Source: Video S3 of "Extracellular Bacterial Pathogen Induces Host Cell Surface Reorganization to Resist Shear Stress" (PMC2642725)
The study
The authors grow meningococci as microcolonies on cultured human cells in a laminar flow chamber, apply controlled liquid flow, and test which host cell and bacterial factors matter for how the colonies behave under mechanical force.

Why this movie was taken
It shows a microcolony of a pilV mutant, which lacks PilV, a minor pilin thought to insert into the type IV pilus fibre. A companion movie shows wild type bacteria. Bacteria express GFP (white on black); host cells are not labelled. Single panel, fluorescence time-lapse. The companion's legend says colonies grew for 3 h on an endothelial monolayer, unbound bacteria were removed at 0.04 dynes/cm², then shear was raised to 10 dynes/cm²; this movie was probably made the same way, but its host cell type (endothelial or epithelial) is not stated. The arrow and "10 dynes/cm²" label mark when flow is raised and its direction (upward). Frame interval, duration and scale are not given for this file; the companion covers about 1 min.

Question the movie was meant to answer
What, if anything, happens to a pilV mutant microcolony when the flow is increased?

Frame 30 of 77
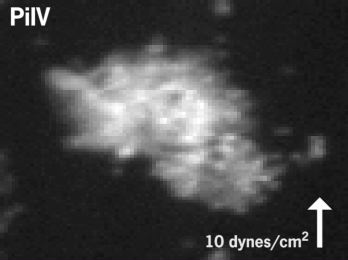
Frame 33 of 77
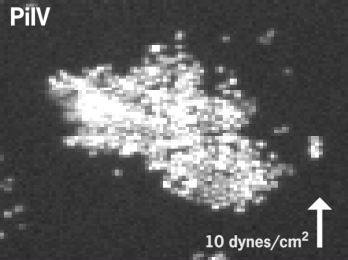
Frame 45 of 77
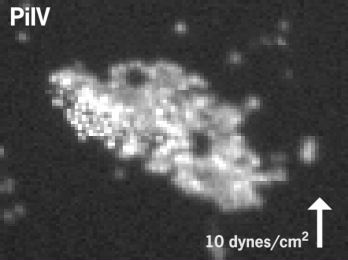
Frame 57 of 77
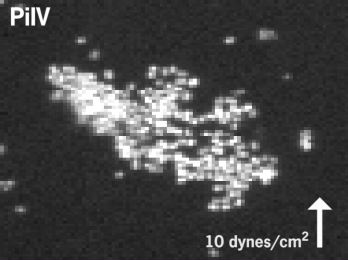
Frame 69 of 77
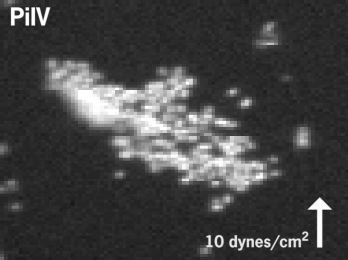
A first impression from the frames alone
The colony fails by opening internal holes whose rims then break, like a film tearing. Seen: near the downstream edge, cocci still fill an area at frame 43 that is a dark, roughly round hole at 45. By 49 the hole is much wider and bounded downstream by a thin arch of bacteria. By 51 to 55 the arch is broken and the area is open to the margin. A second hole, in the middle, grows from small clefts (36 to 43) into branching gaps with narrow strands between lobes. Established knowledge: drag on a surface aggregate is expected to act most strongly on exposed edges and tops. Inference: loss that starts inside, and a rim that outlasts the cleared area, suggest that cohesion is uneven and that a patch of cocci can leave together once its weakest contacts fail. Rim bacteria may be held in tension by pili, or by host membrane under the rim. Hole opening and rim rupture would be a different mode of failure from edge erosion, and are not covered by the background.

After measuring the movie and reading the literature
Two small holes in an eroding bacterial colony
In one colony of meningitis bacteria lacking a pilus protein, strong flow mostly strips the edge, but two gaps about three micrometres wide also open inside: one breaks out through a thin strand of bacteria that had only just moved into place, and the other later fills in.

First, the limits: this is one pilV colony with two hole sites. Nothing here tests tension, pili or host membrane, and there is no second pilV movie.

The first reader saw holes open inside a flow-stripped colony, a rim break later, and proposed tearing like a film. The holes are real, but tearing is not the best account.

There are only 20 distinct pictures, and the claimed sequence rests on six (42, 45, 48, 51, 54, 57), with changing focus. By frame 33 the heap has thinned to resolvable cocci, as the paper's scheme predicts. Two dark areas then appear. The top one is enclosed at 45 and 48 and open from 51; the middle one, about 42 px from the outside, opens at 45. Both approach background. At 45 and 48 the largest void, the middle one, is bigger than random coccus-sized loss gives; at 42 and 57 it is not.

For 1 of 2 holes the first reader's sequence holds in part: hole, arch, break. But part of that arch was new. At 39 an open notch lay beside the site; at 42-48 bacteria lie across its mouth, and by 51 they are gone. Blurring frame 39 to match does not create this bridge. Against the opposite extreme, the hole was not simply the notch roofed over: overlap was 3% at 45 and 26% at 48. It began beside the notch.

The other hole stays enclosed at threshold 40 to frame 63, fluctuates, and is filled at 66-72. Matched blurring does not reproduce the filling, so movement of bacteria is likelier than focus, though local codec faults remain possible.

Hole opening is not how this colony mainly loses area. From 42 to 57, 56% of the outer 5 px goes, falling to about 5% beyond 25 px; the hole regions hold at most about a fifth of the loss. Still, a third of lost pixels lie deeper than 10 px, so edge erosion alone does not suffice.

Comparable holes appear in 0 of 2 other movies, one of them often out of focus.

The paper reports gradual disruption from this movie; none of its eight figures shows hole growth. My searches, mostly titles and abstracts, found no such description. I read this as patchy loss and rearrangement in a weakly held remnant, about 75% likely: a minor detail of known disruption. Faster confocal stacks of several colonies would decide.

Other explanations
1) Film-like tearing (interior start, growth, rupture of a tensed rim). For: 1 of 2 holes is enclosed at 45-48 and open at 51, starting beside rather than in the notch. Against: part of its arch was not there at 39; the other hole closes without outward rupture at threshold 40 (0 of 1); nothing measures tension. About 15%.
2) Focus or codec artefact. For: sharpness varies more than tenfold, 42-47 mix sharp and soft patches. Against: hole cores approach background; matched blurring reproduces neither bridge, holes nor refilling. That test uses uniform Gaussian blur, so local codec errors or a tilted focal plane are not excluded. As sole cause about 4%.
3) Host-cell pattern beneath. Untestable, host unlabelled. About 5%.
4) Bleaching or drift. Against: an isolated bacterium stays within about 4 px, patch shifts are 1 px or less to frame 72. Under 1%.

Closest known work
Nearest opened: PMC2642725, same movie and same disruption to a basal layer. Left as new: only the geometry and timing of two gaps in one colony.
PMC6202395 (opened, passages): membrane protrusions in a pilus meshwork give microcolonies coherence against shear; no holes in passages read.
PMC4195755 (opened, passages; commentary on Imhaus and Dumenil): pilV phenotype largely explained by fewer surface pili, compatible with weak anchoring; no flow-failure geometry in passages read.
PMC13469578 (not opened, abstract): spontaneous holes in animal cell monolayers, no flow.
PMC9544383 and PMC3856045 (not opened, abstracts): biofilm deformation or detachment under flow, the general kind.

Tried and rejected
Uniform defocus as the source of bridge, holes or refilling: rejected by matched blurring. Drift: patch shifts 1 px or less up to frame 72. Saturation hiding earlier holes: cannot be excluded before 30; frames 39-42 show no hole at either centre at threshold 40. Pure displacement of cells from hole into rim: rejected, surrounding signal also falls (162, 159, 139 thousand at 42, 45, 48), so there is net loss. Upstream versus downstream loss 42-57: 23% against 25%, no clear difference. My own simplest version, that the top hole is just the notch roofed over: rejected, overlap only 3% at 45 and 26% at 48. The lower-right object as fiducial: unusable, the box caught the drawn arrow.

